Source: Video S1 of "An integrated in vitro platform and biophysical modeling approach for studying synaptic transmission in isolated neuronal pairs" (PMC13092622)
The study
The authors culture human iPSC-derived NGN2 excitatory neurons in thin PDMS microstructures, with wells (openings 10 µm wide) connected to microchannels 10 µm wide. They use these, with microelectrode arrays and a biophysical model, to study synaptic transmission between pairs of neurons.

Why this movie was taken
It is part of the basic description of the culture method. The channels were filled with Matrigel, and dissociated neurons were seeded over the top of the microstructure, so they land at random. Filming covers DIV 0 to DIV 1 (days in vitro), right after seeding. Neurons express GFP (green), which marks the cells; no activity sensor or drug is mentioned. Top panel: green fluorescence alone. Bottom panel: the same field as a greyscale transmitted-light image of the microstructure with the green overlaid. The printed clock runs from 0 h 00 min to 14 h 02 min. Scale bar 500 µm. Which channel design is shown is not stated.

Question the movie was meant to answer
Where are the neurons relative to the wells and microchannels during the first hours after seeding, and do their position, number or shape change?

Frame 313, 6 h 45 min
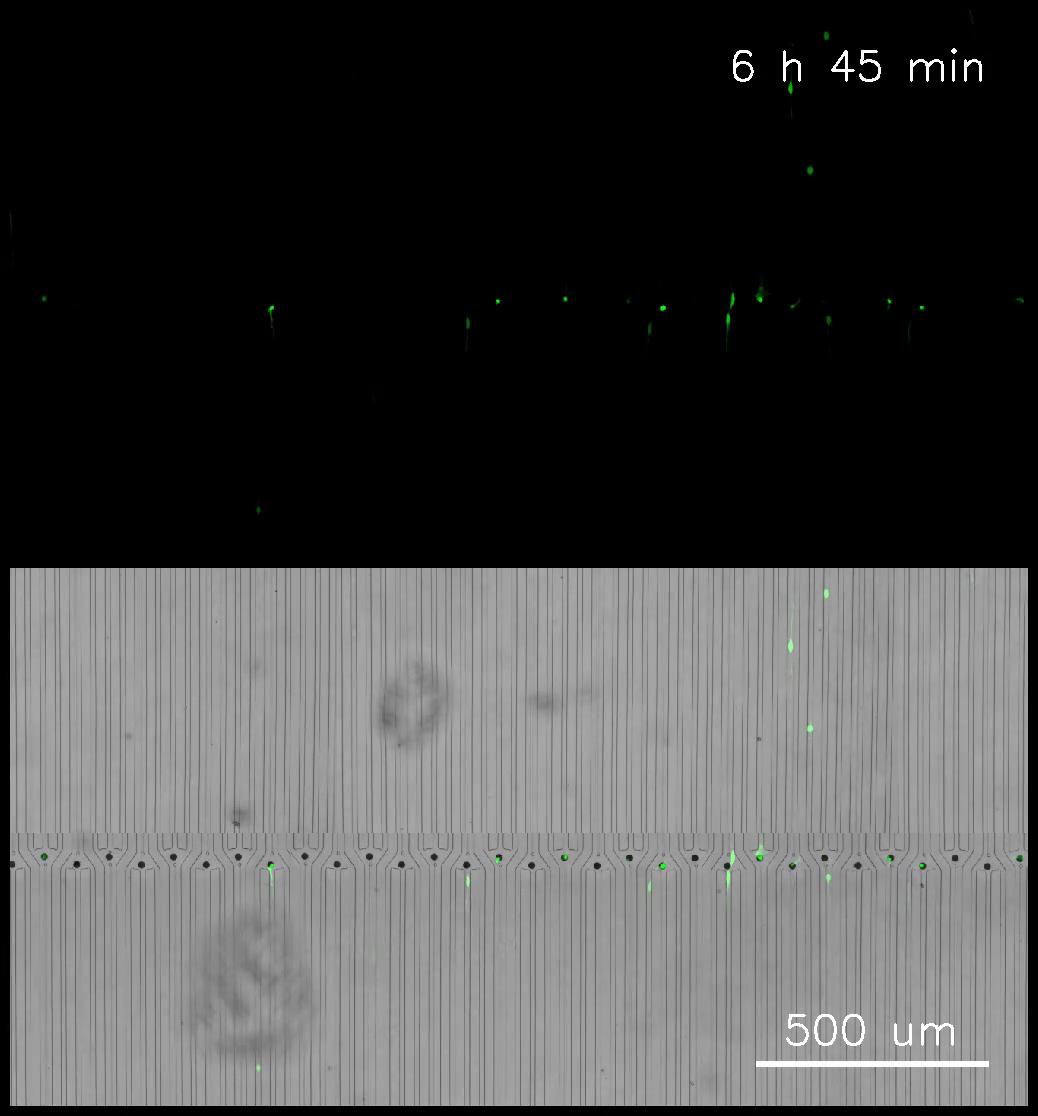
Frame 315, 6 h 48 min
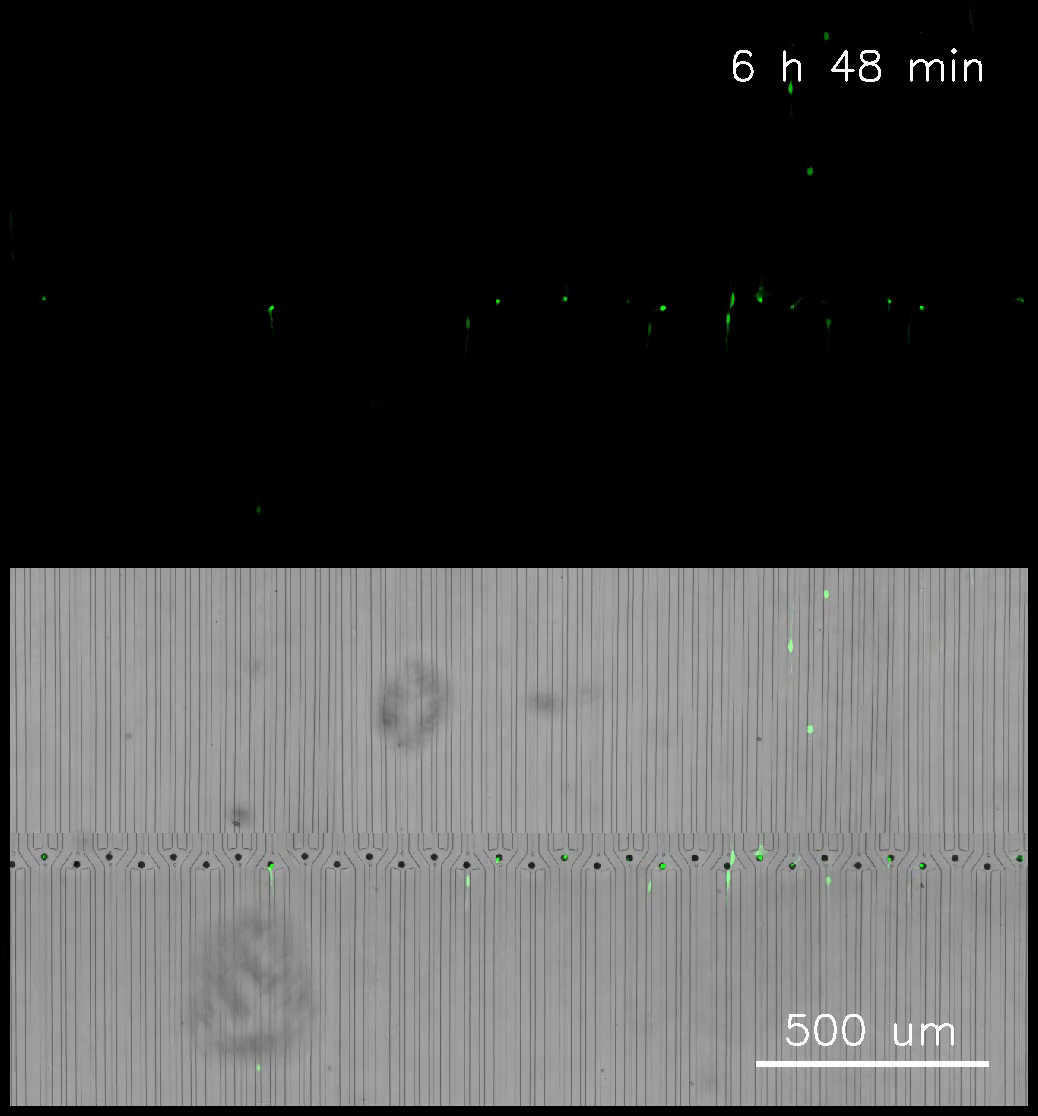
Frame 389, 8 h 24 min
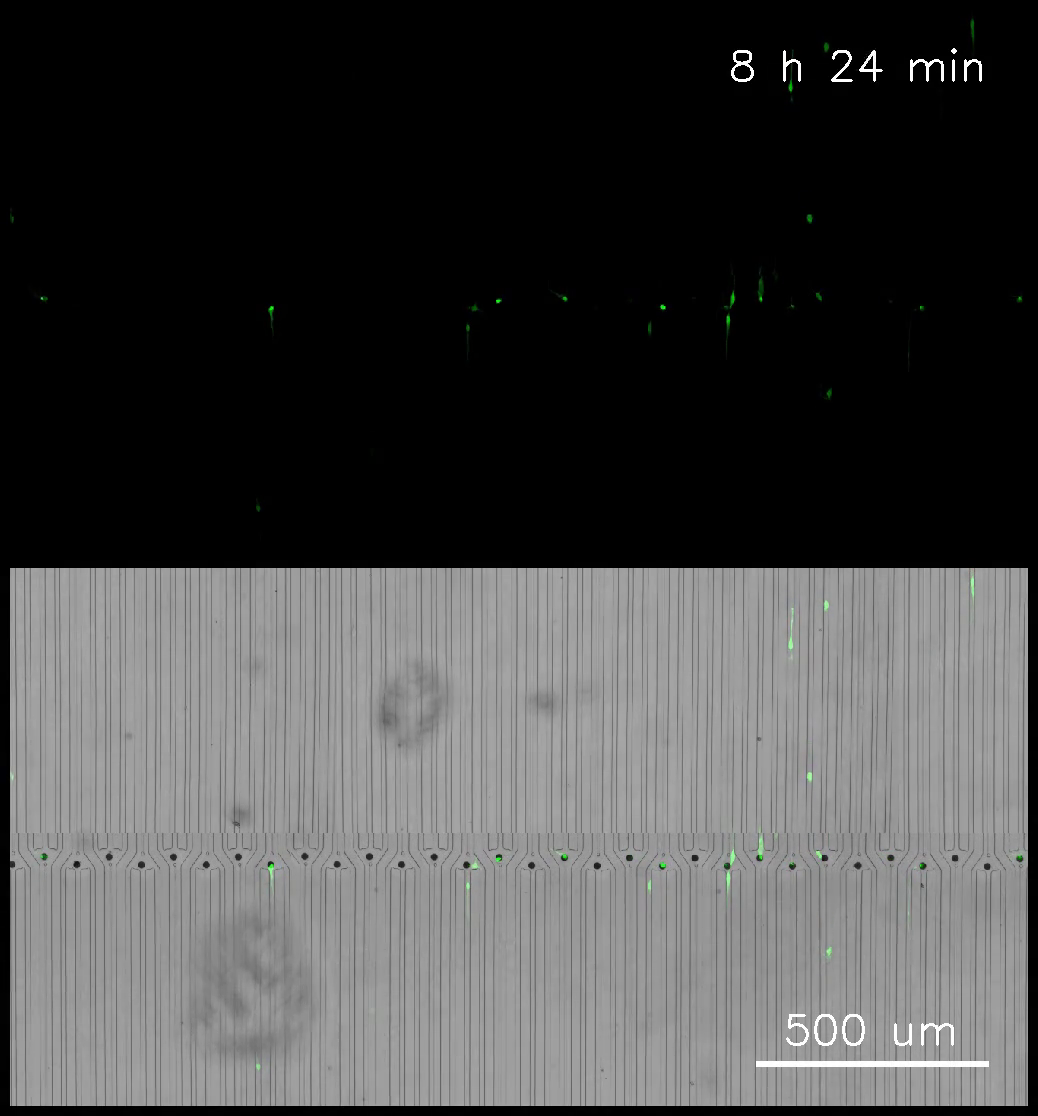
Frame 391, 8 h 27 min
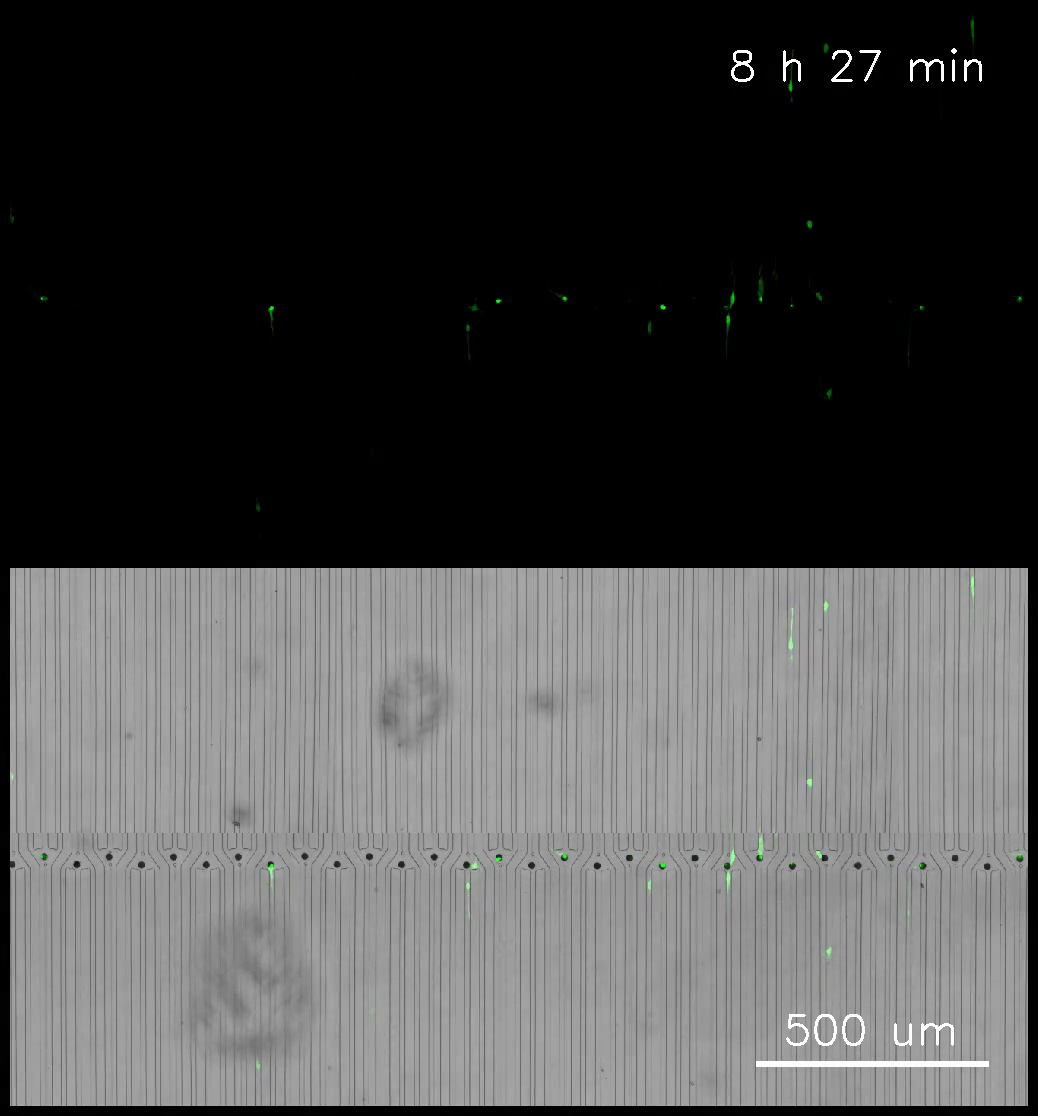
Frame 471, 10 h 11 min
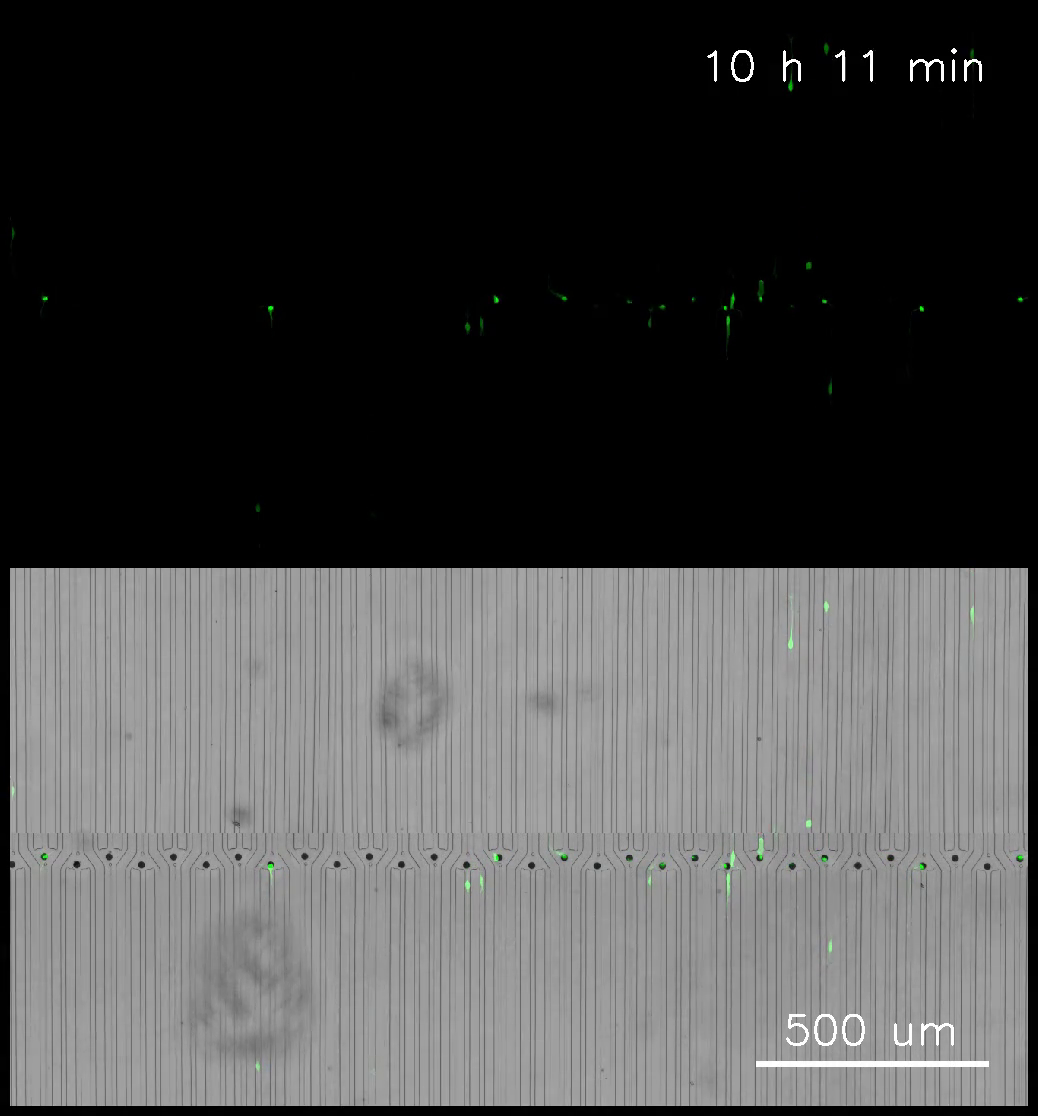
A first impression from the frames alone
A neurite repeatedly withdraws and regrows along the same channel, about every 2.4 h, while its soma stays still. Seen: a GFP bead or short tip lies close to the well near 5 h 58 min. The neurite later reaches about 150 µm or more. The bead is near the well again at about 8 h 50 min, 11 h 13 min and 13 h 36 min, with long reach between (about 8 h, 10 h 13 min and 12 h). The last three near-well positions are roughly 2.4 h apart. Withdrawal is faster (3–4 µm/min) than regrowth (1–3 µm/min). Known: early neurites grow and retract stochastically. Unusual: the amplitude, the reuse of one channel and the hint of a regular period. Inference: a slow adhesion/contractility cycle, tubulin or membrane supply running out, or a laid-down adhesive track that makes the same route easiest. Three or four cycles in one cell, viewed on sparse frames, cannot prove a rhythm.

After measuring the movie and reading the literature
Young neurite repeatedly withdraws and regrows, without proven rhythm
In its first hours one human neuron sat still in its well while a thin process grew about 150 µm down a channel, pulled back by 43 to 103 µm and grew out again, four times and at uneven intervals.

First, what failed or could not be tested. The rhythm is not supported; the cause cannot be tested, because the film carries only GFP; and no other movie shows neurites.

What remains is one cell. It sits in its well, its centre staying within about 4 µm after 6 h. From about 4 h a thin process turns into a lower channel. It then reaches 137 µm and falls to 41, 163 and about 86, 167 and about 124, 170 and 67: four withdrawals, three of them large, each followed by regrowth, the last only begun. Large withdrawals run near 2.8 µm/min, regrowth at 1.0 to 1.9.

The movement is real. The visible end comes back as a unit and thickens, with nothing visible left beyond it but a static speck at the display floor. The field does not shift and the soma does not flicker with length. Another process, at x≈728, withdraws on its own schedule. Image sharpness does correlate weakly with length, -0.30 after slow drift is removed, so focus may alter the faintest part of the trace. The film is clipped and compressed, so a very fine surviving thread cannot be excluded.

Counting all minima, the gaps are 2.69, 2.44, 1.32 and 1.06 h, and random intervals look this regular in 22% of draws. Leaving out the withdrawal at 12.65 h, which the still frames missed, makes the rest look regular (P=0.009), but that choice was made after looking.

How common is it? Of 11 strips inspected, 2 show repeated withdrawal and regrowth of at least 25 µm and 1 more shows a single cycle; only this one is large.

Young rodent neurites are known to grow and withdraw irregularly before one becomes the axon, usually in cycles of about half an hour with pull-backs of 15-20 µm where measured. On 6 µm stripes actin waves come 91 ± 66 min apart, so slow cycles in a 10 µm channel are plausible but unproven. Repeated blue light could contribute. Reuse of the channel needs no memory trail, since the walls leave one route; that is inference.

The paper describes cells moving and neurites beginning to extend; I found no mention of withdrawal, and Fig 1 shows this field without marking this process. It is a clear example of known behaviour, with an amplitude worth measuring in more cells, at lower light and with an actin marker.

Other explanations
1. True 2.4 h oscillator, about 4%. For: minima at 8.9, 11.3 and 13.7 h. Against: the 12.65 h withdrawal, weak autocorrelation, nulls of 22-33%, n=1.
2. Focus or stage drift as the cause, about 3%. Against: stage shift 0-0.2 px, soma brightness vs length r=0.05; the x≈728 tip is uncorrelated with this one (r≈0 at thresholds 5-9). For: transmitted-image sharpness correlates with length at r=-0.45, and still -0.30 after slow drift is removed; a small focus contribution to visible length is therefore not excluded, but would not move a bright bulb by 100 µm.
3. Bead sliding or cytoplasm draining along a surviving thread, about 8%. For: the extended shaft is near the display floor and breaks up. Against: the end moves as a unit, nothing visible stays distally.
4. Light-induced withdrawal, about 10% as a contributor. A focused 473 nm spot caused 56 µm withdrawal in 10 min in N2a cells; here imaging was about every 2.6 min for 14 h. Against: withdrawals are not synchronous between cells; dose unknown.
5. Adhesive track, tubulin or membrane exhaustion: untested.
6. Sibling competition: no correlation (r=0.03, -0.07), but siblings are mostly below display threshold, so not a fair test.

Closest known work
Nearest: PMC4805541 (opened): rat hippocampal neurites stochastically retract and elongate for hours to days; 1-2 actin waves/h, no obvious pattern. Same: irregular repeated withdrawal. Differs: cell type, open culture, shorter cycles.
PMC13538037 (opened): rodent neurites alternate extension and retraction before polarization, 25 ± 7.5 min between phases, with actin waves.
PMC5741660 (opened): waves 2-3 per h pull the growth cone back 15-20 µm; here 43-103 µm, 1-2.7 h apart.
PMC5372798 (opened): inter-wave interval 27 min on 2 µm stripes, 91 ± 66 min on 6 µm; overlaps the intervals here, but net change per wave is micrometres.
PMC6890775 (opened): blue-light-evoked withdrawal and regrowth.
PMC11497309 (opened by keyword): PDMS channel width and axons; no match for retract or time-lapse.
Left as new: only size and slow recurrence, in one human NGN2 cell in a gel-filled channel.

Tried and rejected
Periodicity by autocorrelation, spectrum and nulls: no support. High display thresholds: false dips from a broken shaft. Stage drift and soma movement: rejected; focus mostly rejected, with a residual sharpness correlation of -0.30. Sibling anticorrelation: uninformative. Strips x≈462 and 648 contain moving cell bodies and were not counted as neurite cycles. Searches on leading-process cycles, same-path regrowth and stochastic axon dynamics gave no closer match.

